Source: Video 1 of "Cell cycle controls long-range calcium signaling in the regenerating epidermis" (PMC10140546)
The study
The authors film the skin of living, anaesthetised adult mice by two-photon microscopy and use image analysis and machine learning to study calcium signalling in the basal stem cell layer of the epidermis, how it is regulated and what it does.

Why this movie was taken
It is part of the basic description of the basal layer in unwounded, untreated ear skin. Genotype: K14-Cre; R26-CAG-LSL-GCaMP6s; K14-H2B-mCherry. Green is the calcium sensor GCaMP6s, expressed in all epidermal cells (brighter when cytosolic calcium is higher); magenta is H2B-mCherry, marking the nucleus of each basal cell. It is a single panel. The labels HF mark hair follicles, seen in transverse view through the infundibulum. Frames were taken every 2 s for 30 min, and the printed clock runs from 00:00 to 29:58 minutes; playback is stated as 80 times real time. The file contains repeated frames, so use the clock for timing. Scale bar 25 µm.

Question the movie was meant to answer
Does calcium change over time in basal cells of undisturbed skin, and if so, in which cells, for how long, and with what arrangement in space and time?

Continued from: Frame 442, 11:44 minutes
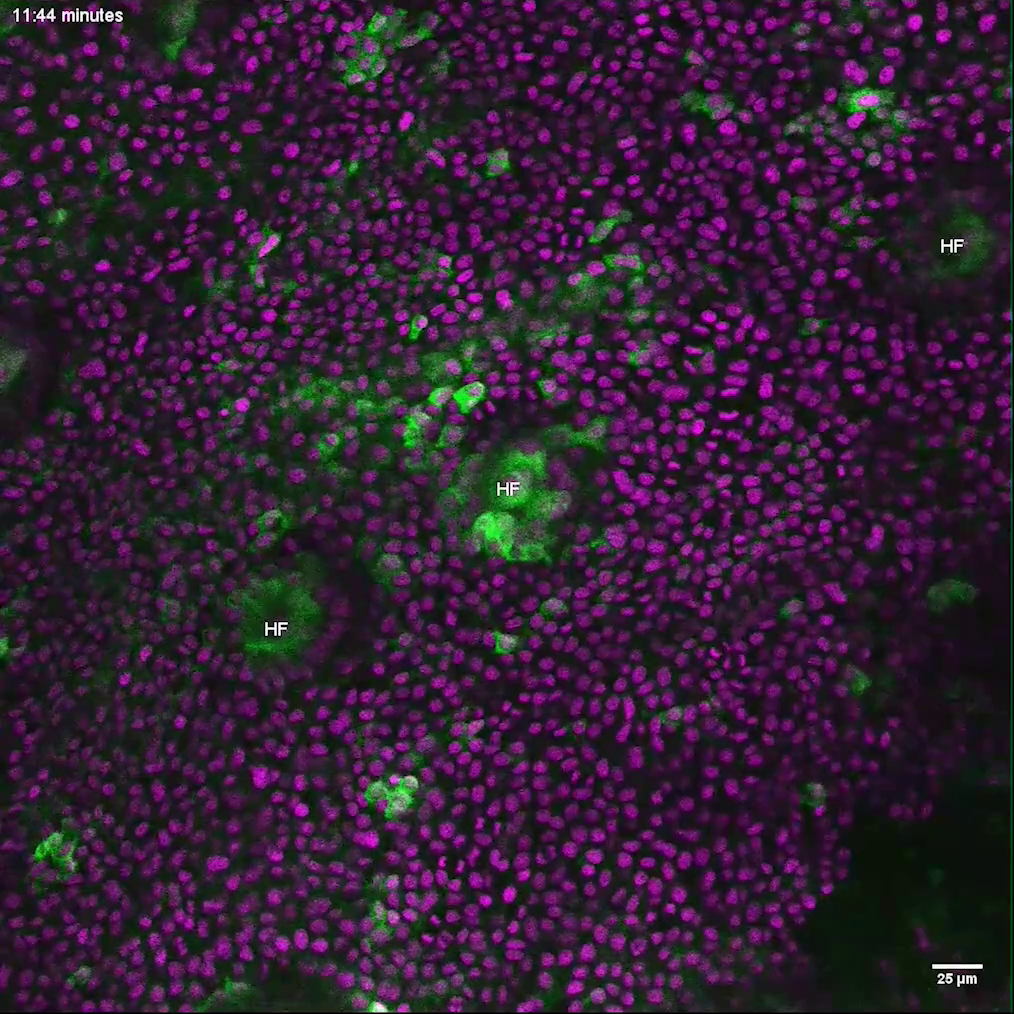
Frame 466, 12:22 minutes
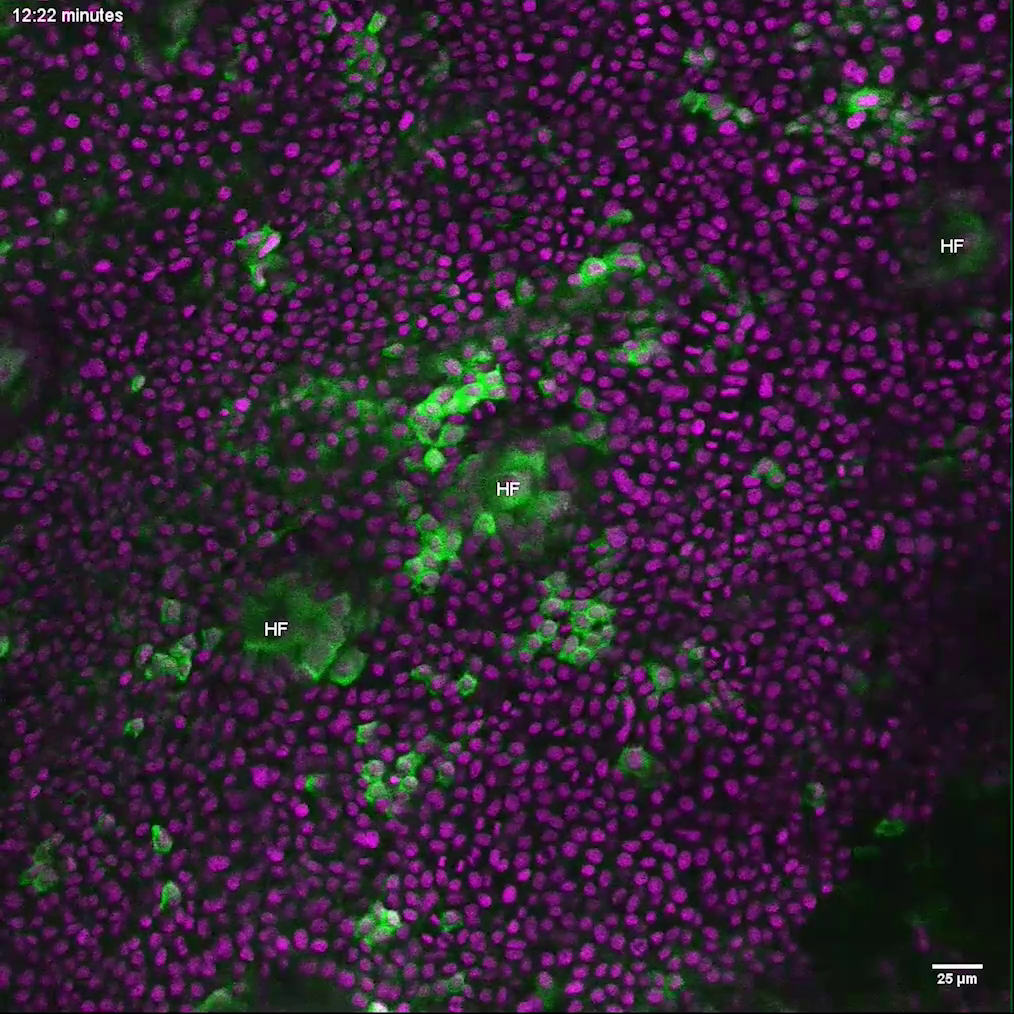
Basal cells around the middle follicle are recruiting neighbours at two speeds. On its upper left flank, two or three bright cells became a continuous band by 12:02, which then extended cell by cell down the follicle edge through 12:22. On the lower-left wall, the group that re-flared dimmed, while touching cells just outside lit from about 12:02 and grew into a cluster. Both sequences fit slow handover, probably through gap junctions or ATP.

Below and right of the follicle, by contrast, roughly ten cells brightened together between 12:16 and 12:22. Only a few scattered cells had been active nearby, so rapid coupling or a shared trigger is likelier there than slow relay.

Left of the lower follicle, cells quiet since 11:30 are active again, another neighbourhood that re-fires. Large, flat-looking cells on that follicle's lower right wall also lit by 12:08; they may be suprabasal. The far lower-left cluster is finally fading after about four minutes.

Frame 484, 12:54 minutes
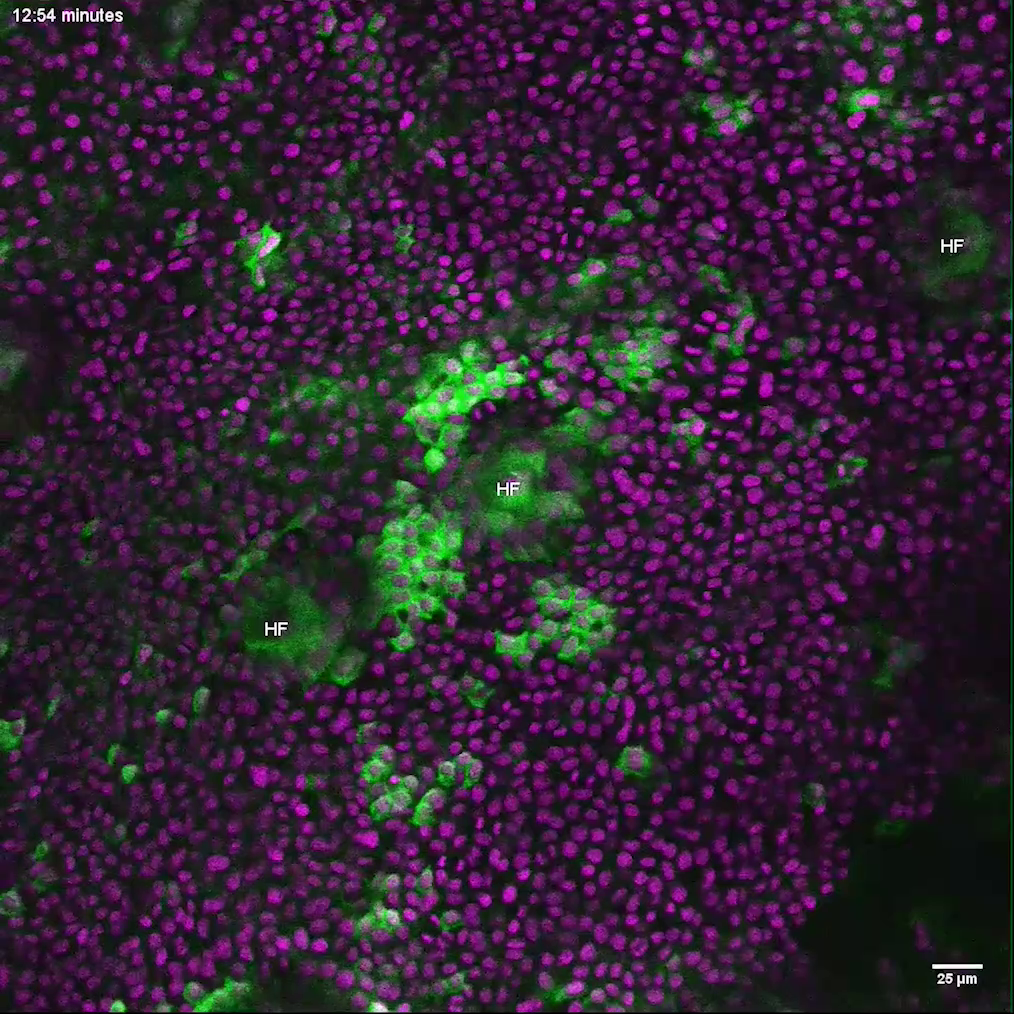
Basal cells in the bridge between the middle and lower follicles are recruiting neighbours outward from an active focus. The lower-left group of about six cells at 12:22 first added cells on its outer side by 12:28, then filled in and extended downward, reaching roughly 20-25 cells spanning about 80 µm by 12:54. Its lower edge moved at about 1 µm/s, favouring relay through gap junctions or ATP over one simultaneous trigger. Early members stayed bright as later ones joined, so the group expanded rather than travelling as a narrow wave.

The upper-left band also held its calcium high, broadening only slightly. The group below and right of the follicle, which rose within seconds, does not simply plateau: it peaked at about 12:34, sagged by roughly a quarter by 12:47 in most of its cells together, and is rising again, while cells at its lower-left edge joined from 12:40. A shared dip and recovery suggests that its members are coupled and release calcium in repeated bouts.

Above the lower follicle, an elongated cell flared by 12:48 and was weakening by 12:54, probably the one that flashed at 09:48. Cells left of that follicle have mostly quieted again.

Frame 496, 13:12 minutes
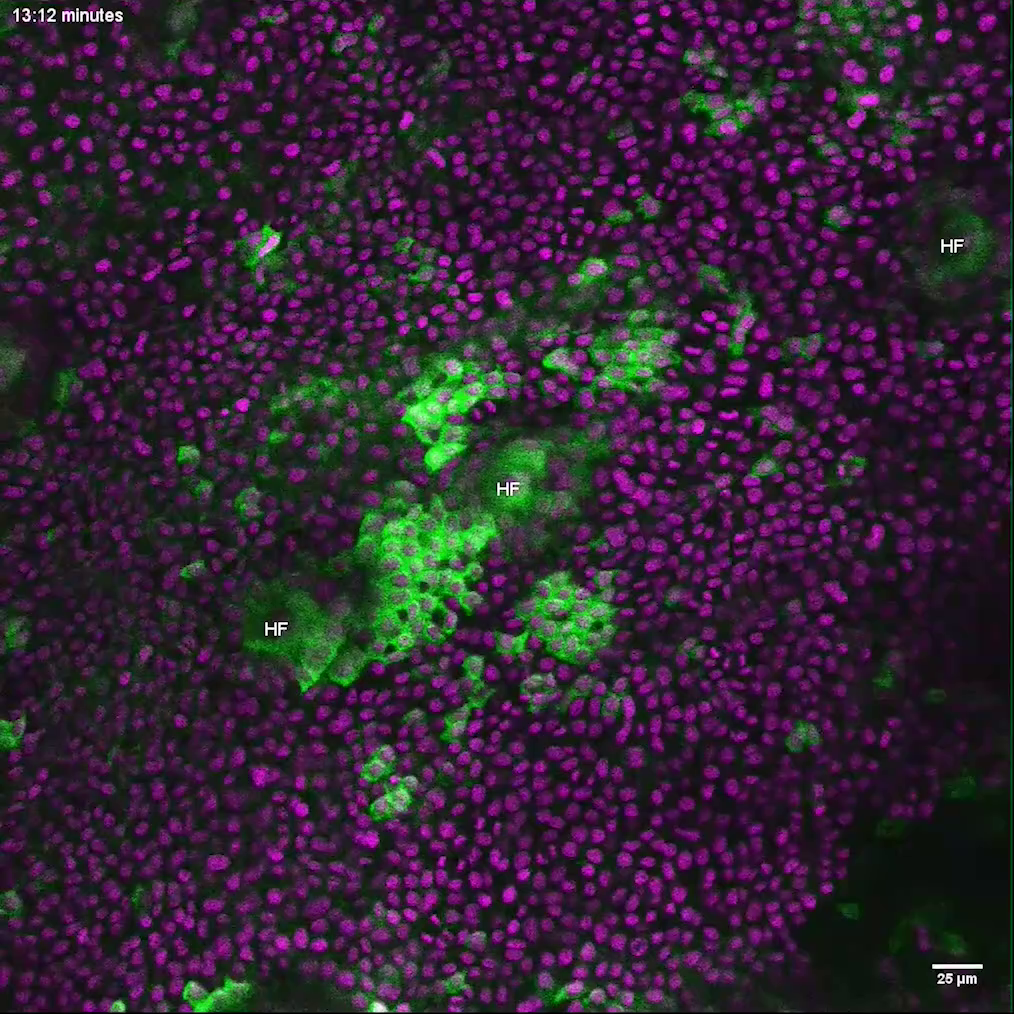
Basal cells in the bridge between the middle and lower follicles are still recruiting neighbours, now on several sides. Cells toward the middle follicle joined by 13:00, and the lower end reached the large, flat-looking cells on the lower follicle's wall by 13:06. Cells on the upper left then filled in, leaving roughly 35-45 bright cells across about 90 µm by 13:12, the largest group so far. The lower edge, which had advanced at about 1 µm/s, stopped at about 13:00-13:06, so growth is now sideways and filling in; the relay, probably through gap junctions or ATP, has limits. Several dark spots inside the group are ringed by active cells. Most contain no H2B-mCherry nucleus, so they are probably gaps or unlabelled resident immune cells, whose bodies can lie in the basal layer (epidermal T cells, PMC6023976). At least one, at the edge, does contain a nucleus and looks like a basal cell that is refractory or poorly coupled.

The fast-rising group below and right of the middle follicle has risen a second time, above its first peak, by about 13:06, mostly with the same cells. A short chain and a few dimmer cells lit just below it, by handover or independently. Farther down, clusters lost members, and a lone bright cell faded by 13:06 without recruiting neighbours.

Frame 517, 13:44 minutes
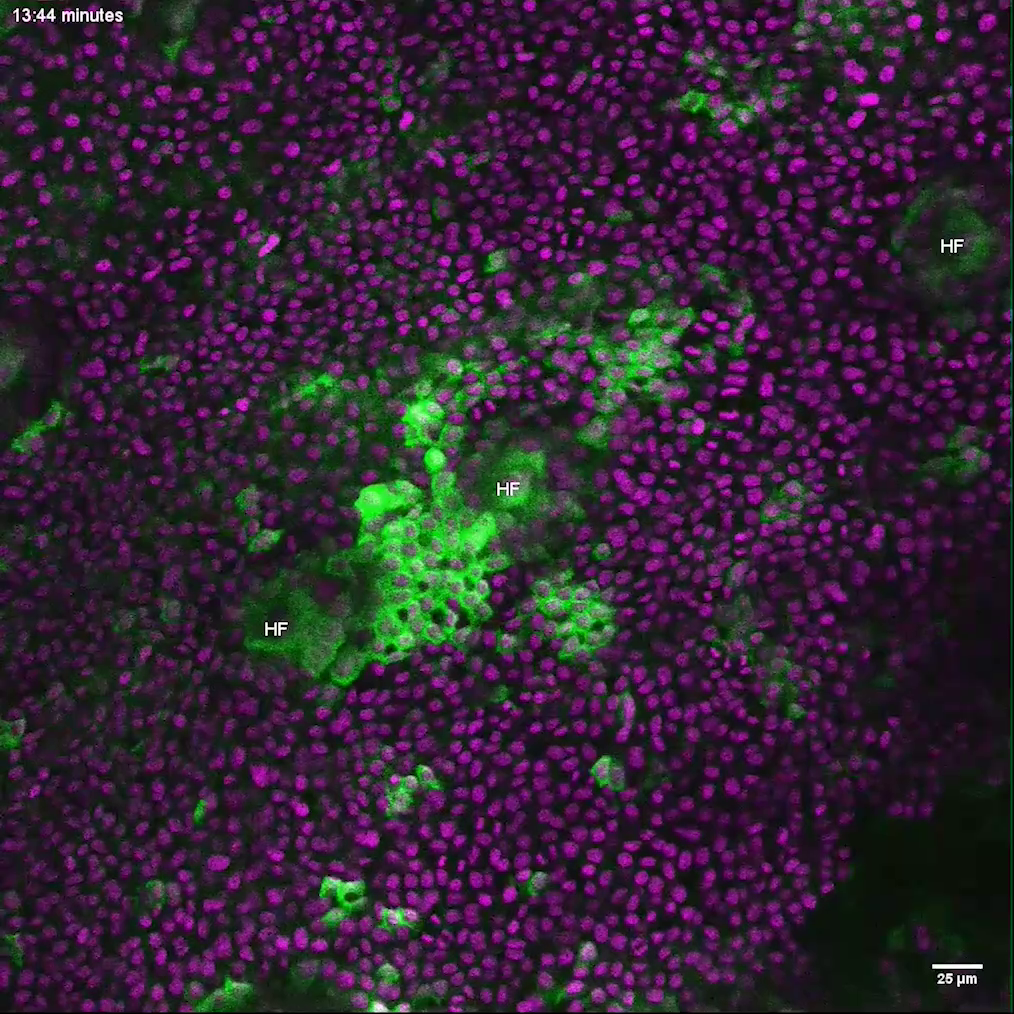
Basal cells in the bridge have joined their active group to the band on the middle follicle's upper left flank. Between 13:16 and 13:22 a few cells in the roughly 15 µm gap lit, and the bridge group's upper-left corner brightened strongly. Both sides were already active, so the link could have formed from either end. A few right-edge cells joined later, but expansion has mostly stalled while many early members stay bright after more than a minute. This suggests prolonged calcium release or entry, with the outward relay running down.

The two linked groups do not act as one unit: the upper band thins and dims while the bridge stays high, probably because each cell ends its own signal. The fast-rising group below and right of the middle follicle fell again between 13:19 and 13:35, to about two-thirds of its height, and has largely recovered by 13:44. Most of its cells dip and recover together while a few stay high, and the rises return about every 35-45 s. Coupled cells that empty and refill their stores, or whose IP3 receptors recover together, would behave this way.

Far from these groups, a small cluster near the bottom lit by 13:44 and a loose patch on the right by 13:38, probably triggered independently.

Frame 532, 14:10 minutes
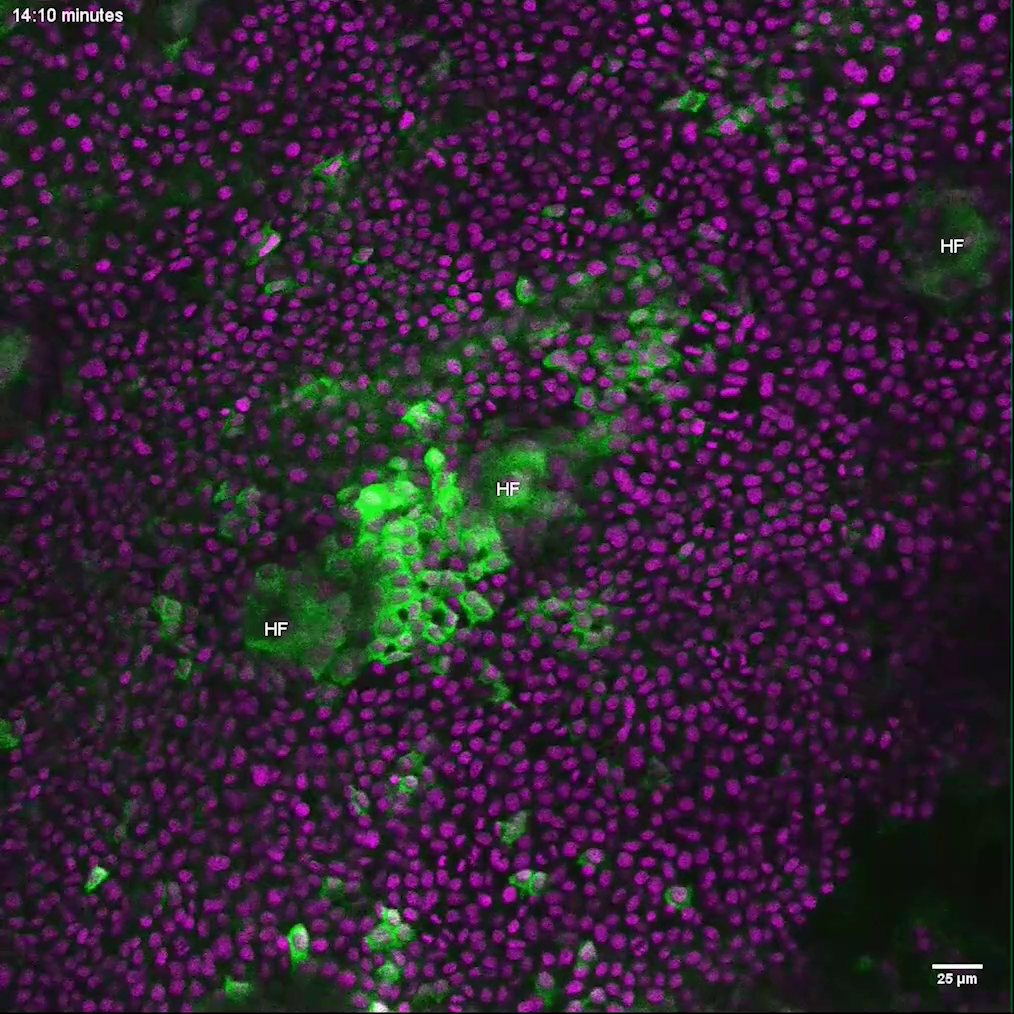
Basal cells in the bridge are now ending their shared calcium rise, and recovery is patchy rather than a wave running back. The group kept its outline through about 13:52. After that, cells in its middle and on the side toward the middle follicle dimmed one by one, leaving dark gaps by 14:10. Its upper-left corner stayed very bright and even gained a few small neighbours, so recruitment and recovery overlap within one group. Pumping by SERCA and plasma-membrane pumps probably lowers calcium at a different time in each cell, while release or entry persists longer in others.

The group below and right of the middle follicle held many bright cells through 13:52, then fell to a few dim ones by 14:10, nearly two minutes after its fast start. The upper-left band has shrunk to one or two bright cells.

In the quiet upper left, single cells about 40-50 µm apart lit by 13:52 and 13:58 with silent cells between them. Independent firing is likelier than contact relay, though diffusing ATP is possible.

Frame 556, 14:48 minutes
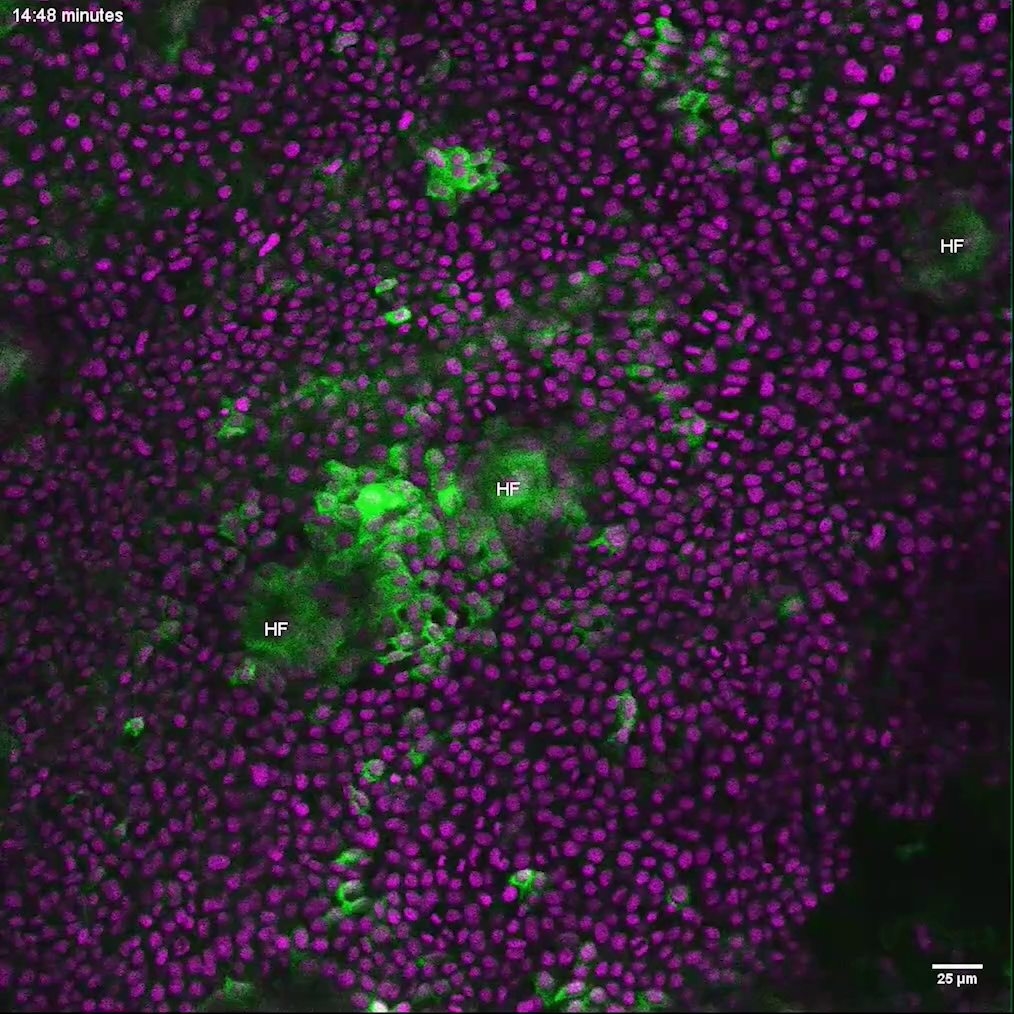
Basal cells in a quiet area well above the middle follicle have just raised calcium almost together. Nothing comparable was bright there at 14:42, yet by 14:45 about seven to ten touching cells spanning roughly 35 µm were lit, and by 14:48 only a few more had joined. Even spreading from its centre, a relay would need about 5 µm/s or more, several times faster than the bridge's 1 µm/s. Unusually strong coupling or a shared trigger, such as a burst of ATP, is therefore likelier than the slow handover seen there.

The bridge shows the slow mode again while it recovers. Its very bright upper-left corner has recruited several cells outward since 14:16, extending about 20 µm, as the rest keeps dimming. Cells by the middle follicle's lower-left wall briefly flared around 14:24-14:30, then faded, so one part of the waning group could still respond.

Near the top edge, activity shifted about 40 µm outward from 14:24 as earlier members faded, suggesting handover. The bottom cluster peaked near 14:16 and had weakened by 14:30; a few cells above it then lit, perhaps independently.

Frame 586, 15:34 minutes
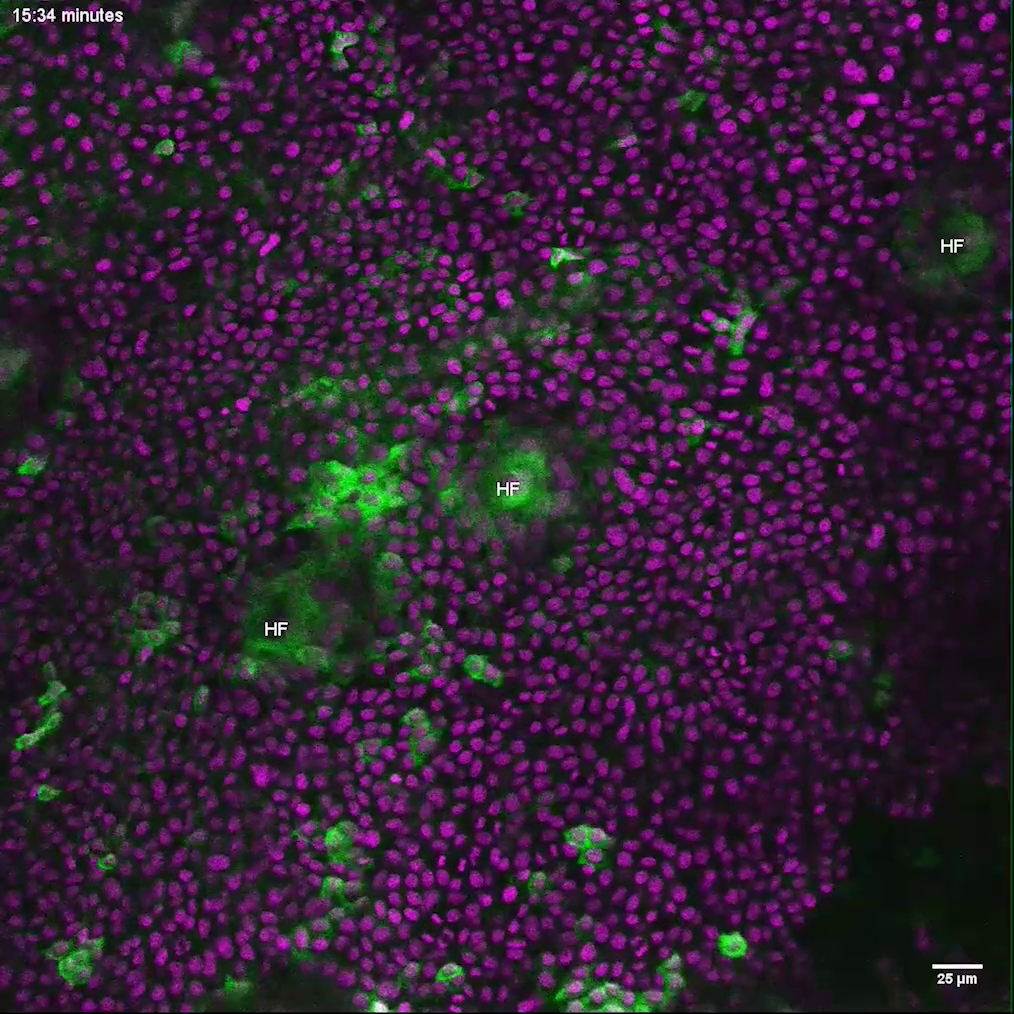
Basal cells in the bridge have finished most of their shared calcium rise, leaving an isolated core. The limb beside the lower follicle faded unevenly after 14:56 and was nearly dark by 15:20. The upper-left corner stayed high as a network about 50 µm wide; its brightest cell fell to its neighbours' level by 15:12, and outward recruitment has stalled. Prolonged calcium release or entry can therefore persist locally without driving further spread.

The group well above the middle follicle, which rose within seconds, also ended quickly: most members dimmed between 14:56 and 15:12, leaving a few on its lower side. Compared with the earlier fast-rising group, which lasted nearly two minutes, this shows that onset speed does not set duration.

Near the bottom, a small cluster flared at about 14:55, dimmed by 15:04, flared again at about 15:25 and is already weakening, so this patch can re-fire in about half a minute, probably with some of the same cells. A round cell to its right has stayed lit since about 15:14 without recruiting neighbours, whereas far left a single elongated cell was followed by a short chain, probably through local coupling.

